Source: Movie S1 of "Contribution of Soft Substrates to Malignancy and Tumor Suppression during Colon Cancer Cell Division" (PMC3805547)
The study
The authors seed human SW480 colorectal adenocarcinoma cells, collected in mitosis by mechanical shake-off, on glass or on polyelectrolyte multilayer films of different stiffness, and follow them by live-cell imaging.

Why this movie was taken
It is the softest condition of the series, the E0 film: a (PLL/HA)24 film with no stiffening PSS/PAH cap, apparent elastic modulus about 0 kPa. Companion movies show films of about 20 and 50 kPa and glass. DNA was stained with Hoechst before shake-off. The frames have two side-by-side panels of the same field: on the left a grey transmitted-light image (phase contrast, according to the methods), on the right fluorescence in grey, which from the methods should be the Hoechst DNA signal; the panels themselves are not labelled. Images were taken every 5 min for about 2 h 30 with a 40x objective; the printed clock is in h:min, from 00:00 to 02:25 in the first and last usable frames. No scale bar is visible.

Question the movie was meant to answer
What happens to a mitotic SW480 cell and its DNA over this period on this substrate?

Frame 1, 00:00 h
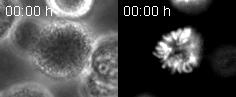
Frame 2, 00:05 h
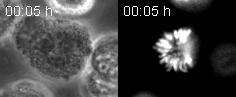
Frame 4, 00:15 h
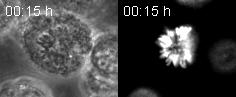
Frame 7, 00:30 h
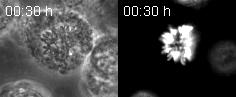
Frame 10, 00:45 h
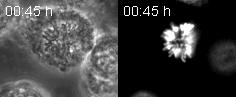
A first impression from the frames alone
Two touching or nearby cells go through the same abrupt loss of optical density one after the other, which suggests membrane failure, possibly caused by film chemistry rather than softness. Seen: the mitotic cell loses its refractile rim and dark centre and absorbs its bleb between 00:00 and 00:05. The rounded neighbour keeps a bright halo until 00:10 and loses it by 00:15. The cell on the contact side stays textured and sharp, so a shared refocus does not explain the sequence. Inference: this looks like sequential lysis, either by independent failures on the same substrate or by spread from cell to cell. Established: uncapped PLL/HA films contain mobile polylysine, and polycations can permeabilise membranes. A PSS/PAH cap could limit that contact while it also stiffens the film. The softness series may therefore also be a chemical exposure series, which the background does not address.

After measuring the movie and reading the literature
Two neighbouring cells lose brightness minutes apart
On the softest film, a dividing cancer cell and then one neighbour lose the bright phase-contrast rim of an intact rounded cell about ten minutes apart, which fits the universal cell bursting the authors already report on this film and gives no sign that death spreads or that film chemistry is to blame.

What could not be tested comes first: no membrane-impermeant dye was recorded, there is one E0 movie and one pair of cells, and no inert soft gel was used. Cause and spread are therefore open.

A rounded living cell looks dark with a bright rim in phase contrast because its cytoplasm is denser than the medium. If the membrane fails, the rim goes and internal grains show. The first reader saw this in two neighbours in turn.

The observation holds in 2 of the 2 cells followed. In the mitotic cell, centre-to-rim contrast falls from 71 to 30 grey levels between 00:00 and 00:05, the bleb merges with the outline, and granular texture appears at 00:10. The upper neighbour's halo falls through 221, 205, 96 and 0 bright pixels by 00:15. The field jumps 3 pixels at that moment, but shifting the earlier image still predicts 72 bright pixels; at 00:20 87 are predicted and none found, with the nucleus still in view. The right cell's steady texture argues against a shared refocus, though it is already flat and no viability control. Against this reading, the neighbour is cut by the edge and the bottom cell sharpens over the same frames.

Lysis is the likeliest meaning and is the authors' own: cytoplasm release in all E0 cells, illustrated with this cell, and 0 of 146 completing mitosis. Their later paper finds 93% of this cell line dye-positive on the capped 20 kPa film.

The order means little. Where all cells lyse quickly, two events ten minutes apart are expected by chance. In the E20 movie an edge cell loses its halo (137 to 81) while the central cell keeps its own for about 100 minutes: one weak example against spread, on another film and without contact.

The chemistry point is a fair design criticism, since cap number changes composition and stiffness together, and the authors answer only with protein adsorption. The specific idea that the cap shields cells fares poorly: capped 20 kPa films still lyse 88% of cells, the cap by build order ends in a polycation, and hyaluronic acid blunts polylysine effects elsewhere. Polylysine-coated slides do damage THP-1 cells, so toxicity is not excluded.

Conclusion: a real observation, in substance already in the source paper. Only the uncommented neighbour is new; spread and polylysine lysis remain untested. Interest is low.

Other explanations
1. PLL membrane toxicity, with the cap as barrier (about 15% as main cause). For: THP-1 cells on PLL-coated slides swell and form pores (PMC8951213). Against: E20 is capped and 88% still lyse; 1 capped-film edge cell shows a similar halo loss; by the written build order the cap ends in PAH, a polycation, and E0 ends in HA; HA reduces PLL effects in other systems (PMC2367052). PLL entry into cells: untested.
2. Softness or failed adhesion (not separable from 1). For: lysis 18/88/100% over E50/E20/E0; PLL/HA films are described as non-adhesive. Against: modulus and chemistry vary together.
3. Spread from cell to cell (about 4%). For: order and proximity in 1 pair. Against: 100% base rate; in S3, 1 cell loses its halo and the nearby central cell keeps its own for about 100 min (E20, not touching, so weak).
4. Refocus, drift or the neighbour moving (about 10% for the neighbour, under 5% for the mitotic cell). For: 3-px jump at the key frame, edge-cut cell, bottom cell sharpening. Against: shift prediction.
5. Shake-off, Hoechst or light damage as main cause (about 5-10%). Against: 185/212 complete mitosis on glass with the same protocol.

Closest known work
Nearest: PMC3805547 (opened; source): same cell, lysis in 100% on E0. Left as new: only that 1 uncommented neighbour loses its halo about 10 min later.
PMC6107547 (opened, passages): same group and cell line, E20, 93% ethidium homodimer III-positive after 24 h, called necrosis; no neighbour sequence in the passages read.
PMC8951213 (opened): THP-1 on PLL-coated slides, pores and swelling with GSDMD activation; other cell type, no HA, 12 h.
PMC2367052 (opened): HA suppresses PLL-induced histamine release, oedema and NO effects; not a film study.
PMC10987646, PMC10657445 (not opened; search abstracts only): NINJ1-mediated membrane rupture; not tested here.

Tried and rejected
Neighbour leaving the field by drift: not sufficient. Global refocus: rejected for the mitotic cell. Bright-pixel counts over whole phase panels of S2-S6: dominated by motion, focus and exposure, not used as a negative. S2 cell beside dark granular debris as a test of spread: the debris mask caught background (area 1243-4686 px), so the measurement was discarded; by eye the tracked cell divides and stays haloed beside it, but that the debris is a lysed cell is not shown. The S3 edge value rebounds in single frames (102 at frame 17, 83-87 at frames 20-23) as that cell and another move and focus shifts, so the event is clear but its level is not clean. Hoechst brightening of neighbours (right nucleus 23→62) not used as dye entry, since haloed cells in S3 brighten too. First tracking script failed, redone.

